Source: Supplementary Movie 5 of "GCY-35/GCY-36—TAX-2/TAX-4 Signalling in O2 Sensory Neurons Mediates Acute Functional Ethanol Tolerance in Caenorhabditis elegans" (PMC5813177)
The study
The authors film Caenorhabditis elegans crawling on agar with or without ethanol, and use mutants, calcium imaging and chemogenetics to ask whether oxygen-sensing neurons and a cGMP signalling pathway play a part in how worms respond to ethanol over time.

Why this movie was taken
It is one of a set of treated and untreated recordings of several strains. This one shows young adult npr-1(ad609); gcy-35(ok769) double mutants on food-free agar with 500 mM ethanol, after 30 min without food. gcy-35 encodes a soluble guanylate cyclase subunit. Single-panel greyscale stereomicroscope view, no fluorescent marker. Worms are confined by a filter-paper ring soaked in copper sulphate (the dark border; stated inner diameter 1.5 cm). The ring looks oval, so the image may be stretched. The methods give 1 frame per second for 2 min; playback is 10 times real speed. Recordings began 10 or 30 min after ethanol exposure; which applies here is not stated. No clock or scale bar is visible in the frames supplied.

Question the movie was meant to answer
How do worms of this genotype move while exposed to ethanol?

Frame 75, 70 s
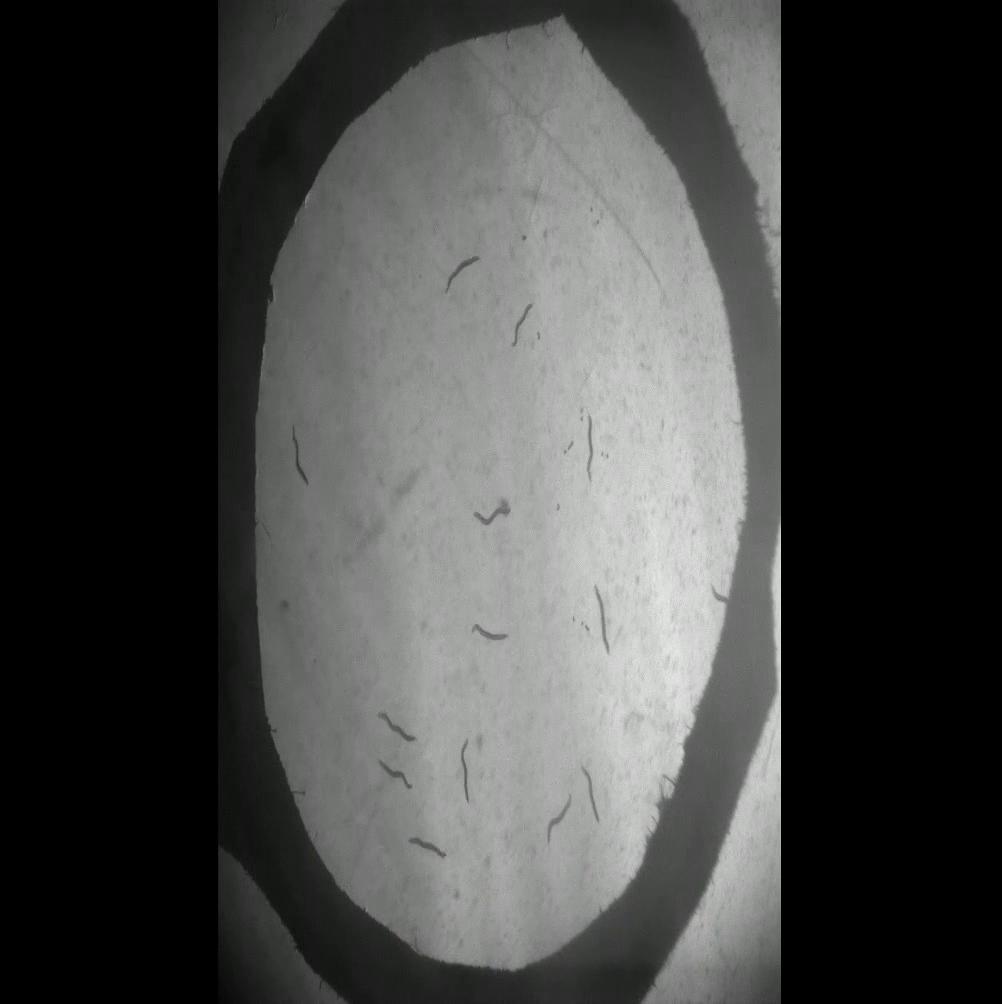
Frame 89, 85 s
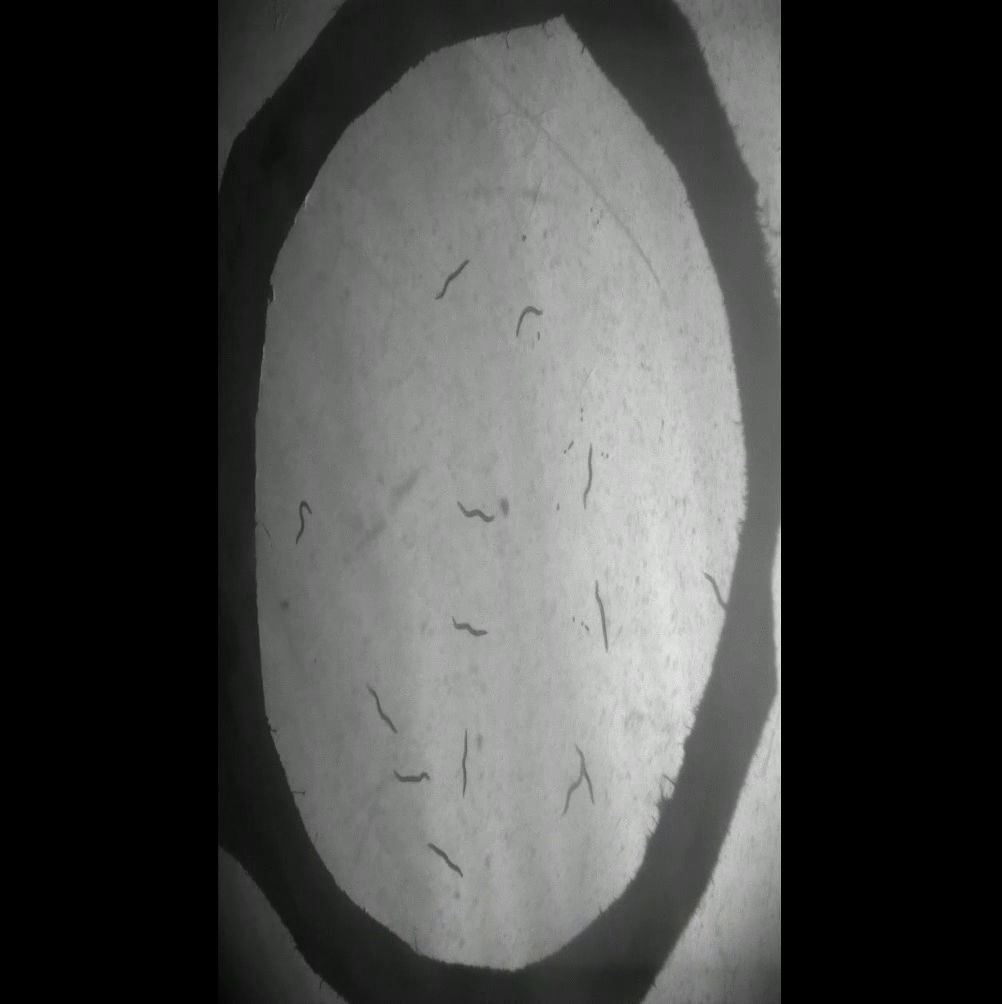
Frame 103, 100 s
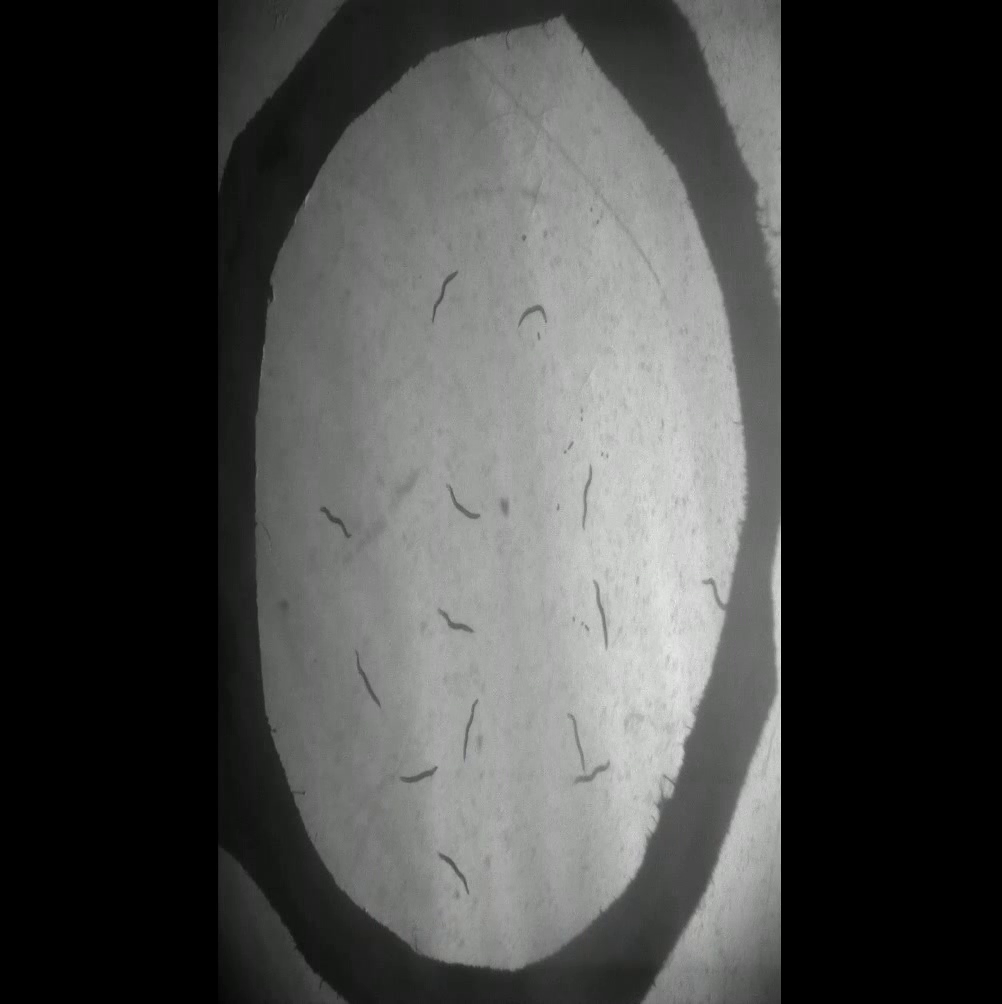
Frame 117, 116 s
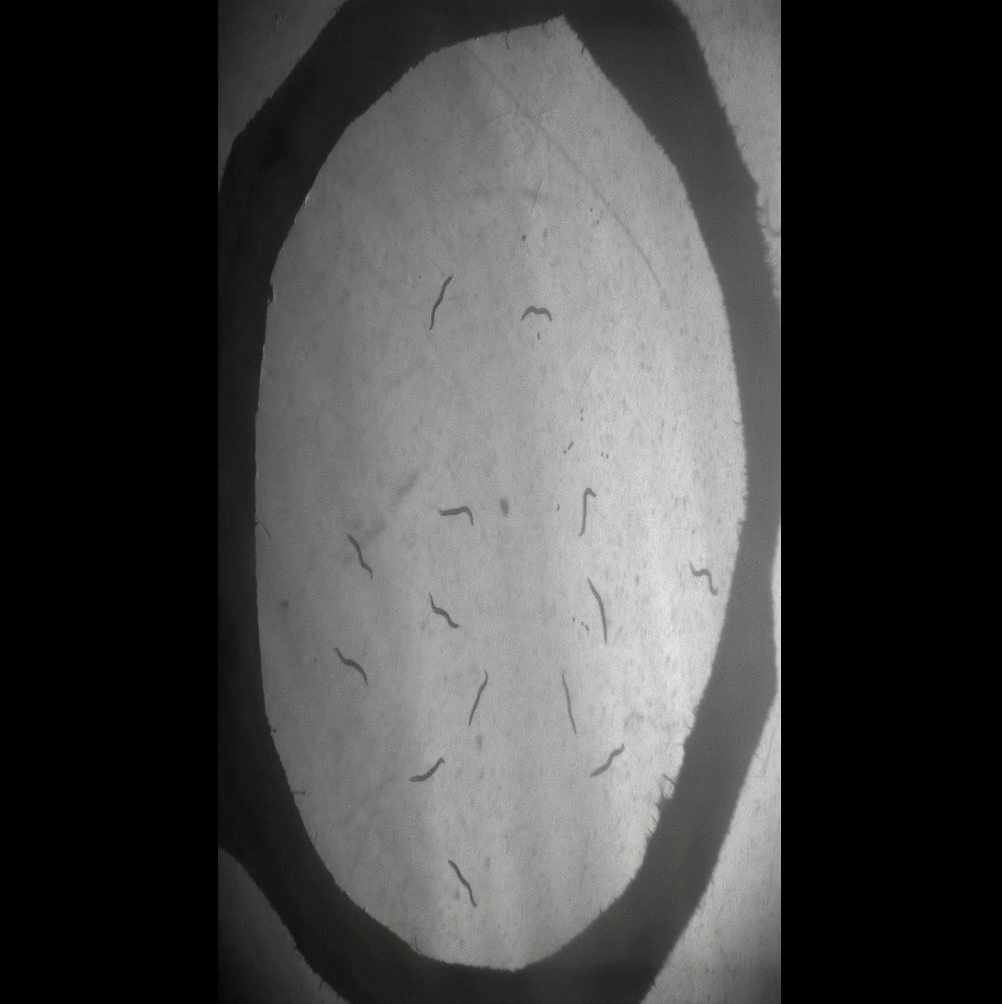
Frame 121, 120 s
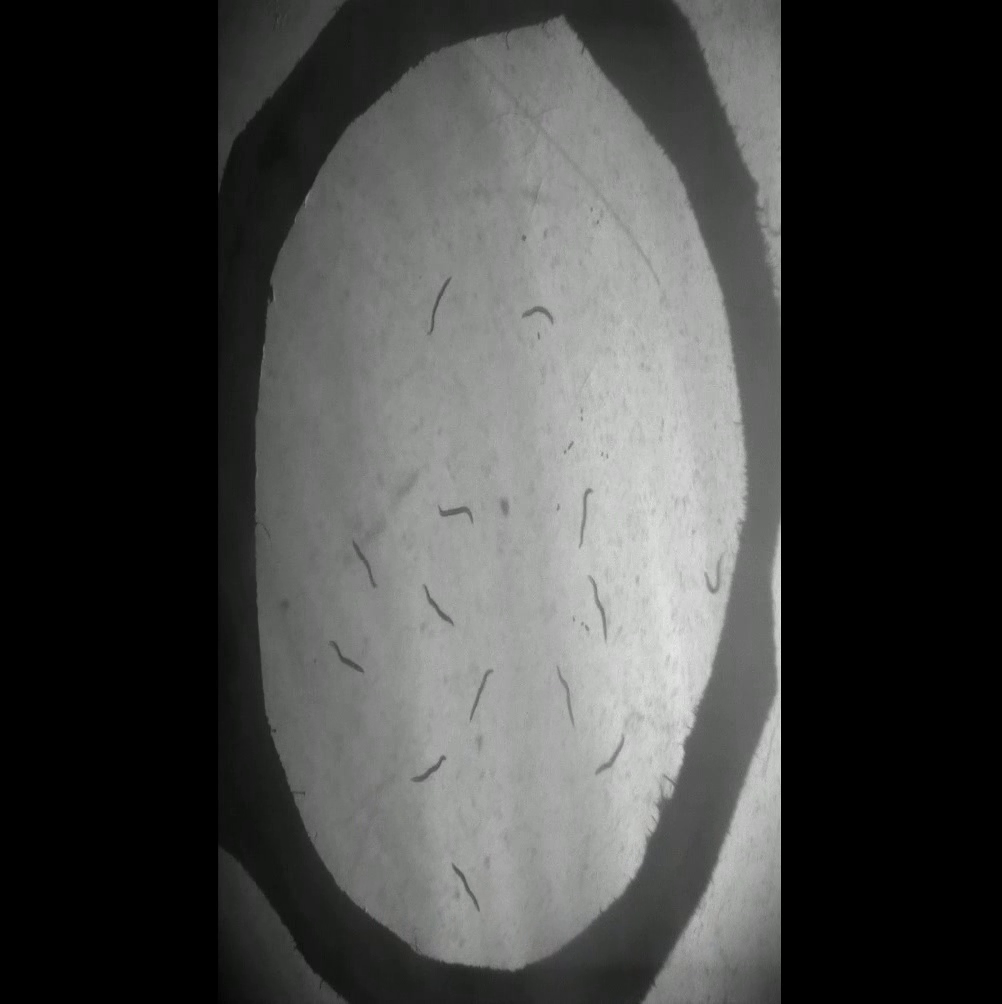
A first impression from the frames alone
Reversals run several times faster than the same worms' ordinary crawling under ethanol. Seen: the border worm backs out in a burst at about 71-73 s. The left-side worm backs up from about 74 s, and the central worm for about 3 s after 104 s. Earlier measurements put the left-side and central bursts at 0.11-0.13 mm/s, against a typical 0.02-0.03 mm/s; both worms then turn and creep again. Known: AVA-driven backward and AVB-driven forward crawling use partly separate motor neurons, and published work reports that 400 mM ethanol slows basal crawling but speeds tap-evoked reversals. Inference: ethanol, alone or with this genotype, may weaken sustained forward drive more than the phasic backward command. Spontaneous reversals and copper-associated ones both show it, so it may not depend on one stimulus.

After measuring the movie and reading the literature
Long reversals stay fast in ethanol-slowed worms
In seven of seven ethanol-slowed worms that made a long backward run, the run was 1.5 to 3.6 times faster than the same worm's forward crawling, but short backward moves were often no faster, and the cause is untested.

A worm on 500 mM ethanol creeps, but some can still move fast backward. In this movie 3 of 15 tracked npr-1; gcy-35 worms make five long backward runs at 134-212 µm/s, while their own forward bouts average 50-78 µm/s. The runs are plain by eye. Two of the three worms named by the first reader are confirmed; the border worm made one outward jump with its front hidden, so its speed cannot be given.

The claim needs trimming. The other 8 of 13 counted reversals were short and ran at only 0.74-1.95 times forward speed. Long reversals are fast; reversals in general are not.

Does ethanol cause the gap? N2 on ethanol, equally slow, shows it in 4 of 4 worms with a long reversal (1.5-3.0 times). Of ten untreated worms, two reached 1.4. Pooled, slow treated differ from untreated (p=0.0004, or 0.002 with a wider speed limit), but neither strain does alone (p=0.057 and 0.11). Treated npr-1 and rescued worms, which stay faster, are mixed. The effect goes with slowness and does not require loss of gcy-35. Long reversals kept 0.97 (double mutant) and 0.53 (N2) of untreated speed, forward bouts 0.41 and 0.35. Once short reversals are included, the double-mutant figures become 0.43 and 0.33, and the contrast there is small.

The first reader inferred that the forward circuit is hit harder than the backward one. That is untested here: no neurons were imaged. One measurement leans against it. After a long reversal, forward crawling was faster than at the worm's other times in 6 of 6 slow treated worms (median 1.96 times), so forward movement can also rise. A closer test weakens any ethanol-specific reading: post exceeded pre in 6 of 7 treated events and also in 4 of 6 untreated ones. I favour loss of sustained drive that a strong command overcomes (about 45%), with selection of the strongest reversals plus a speed ceiling in untreated worms close behind (about 30%).

The source text passages, the locomotion figures and the supplement plot only pooled speed; absolute values are near mine. The nearest known result, PMC12157217, reports faster tap-evoked reversals on ethanol in wild type despite lower basal speed. New here is the same-worm comparison for reversals with no deliberate stimulus. It rests on one movie per condition and three to four worms per slow group, and two reversals began together at the start of filming. The decisive test is direction-resolved tracking of many worms, with and without ethanol, for reversals of every length.

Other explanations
(a) Selection or ceiling: long reversals are the strongest commands and untreated forward crawling is near its maximum, so the ratio falls as cruising speeds up. About 30%. For: short reversals are slow; slow rescue + ethanol worms also had ratios 2.5-3.1. Worms that reversed were also somewhat faster forward beforehand (30-55 µm/s) than non-reversers (28-35) in this movie. Against: forward bouts had the same size rule.

(b) First reader's view: ethanol spares the backward (AVA/A-type) pathway and weakens the forward (AVB/B-type) one. About 18%. For: the contrast for long reversals; separate oscillators known (PMC5780044, abstract only). Against: forward speed can rise to 51-106 µm/s after a reversal in treated worms, and short reversals are slow. Calcium imaging or direction-resolved tracking is needed and cannot be done here.

(c) Measurement error (head swap, dropped or duplicate frames, tracker loss). About 7%. The reversals are visible by eye and most end in turns. Untreated tracks break more often and some frames hit the speed limit; widening that limit left the contrast.

(d) Disturbance at the start of filming: two of the three worms reverse together at frames 14-20. This cannot be excluded for those two events; the other three are not synchronous with them.

(e) Copper-evoked escape: possible only for the border worm.

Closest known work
PMC12157217 (opened, passages), the closest: in wild type, 400 mM ethanol reduces tap-reversal probability and duration but raises initial and final tap-reversal speed. It says ethanol lowers basal speed, that basal speed correlates poorly with tap-reversal speed, and that ethanol shifts the main response to rapid forward movement. Left as new: reversals without a deliberate stimulus, in N2 and in npr-1; gcy-35 at 500 mM, compared with the same worm's forward crawling, with a dependence on reversal length. No such comparison was seen in the passages read.
PMC3969370 (opened, passages): ethanol disinhibits reversals and other crawl behaviours in liquid; no reverse/forward speed comparison in the passages read.
PMC5780044 (abstract only): forward and backward driven by different oscillators; no ethanol.
PMC12831135 (abstract only): tap-reversal speed most plastic early in the reversal; no ethanol in the abstract.

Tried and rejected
Counting every negative-speed bout including 5-px ones gave a median paired ratio of only 1.42, and below 1.1 in 3 of 10 worms. These small bouts include outline jitter, so 12-px and 22-px rules are reported as well. Worms with unclear net direction were dropped. A special role for gcy-35 was rejected because N2 + ethanol shows the same. A strong claim that forward speed doubles after reversals only on ethanol was withdrawn after the pre/post test. A first tracking run timed out and was redone.

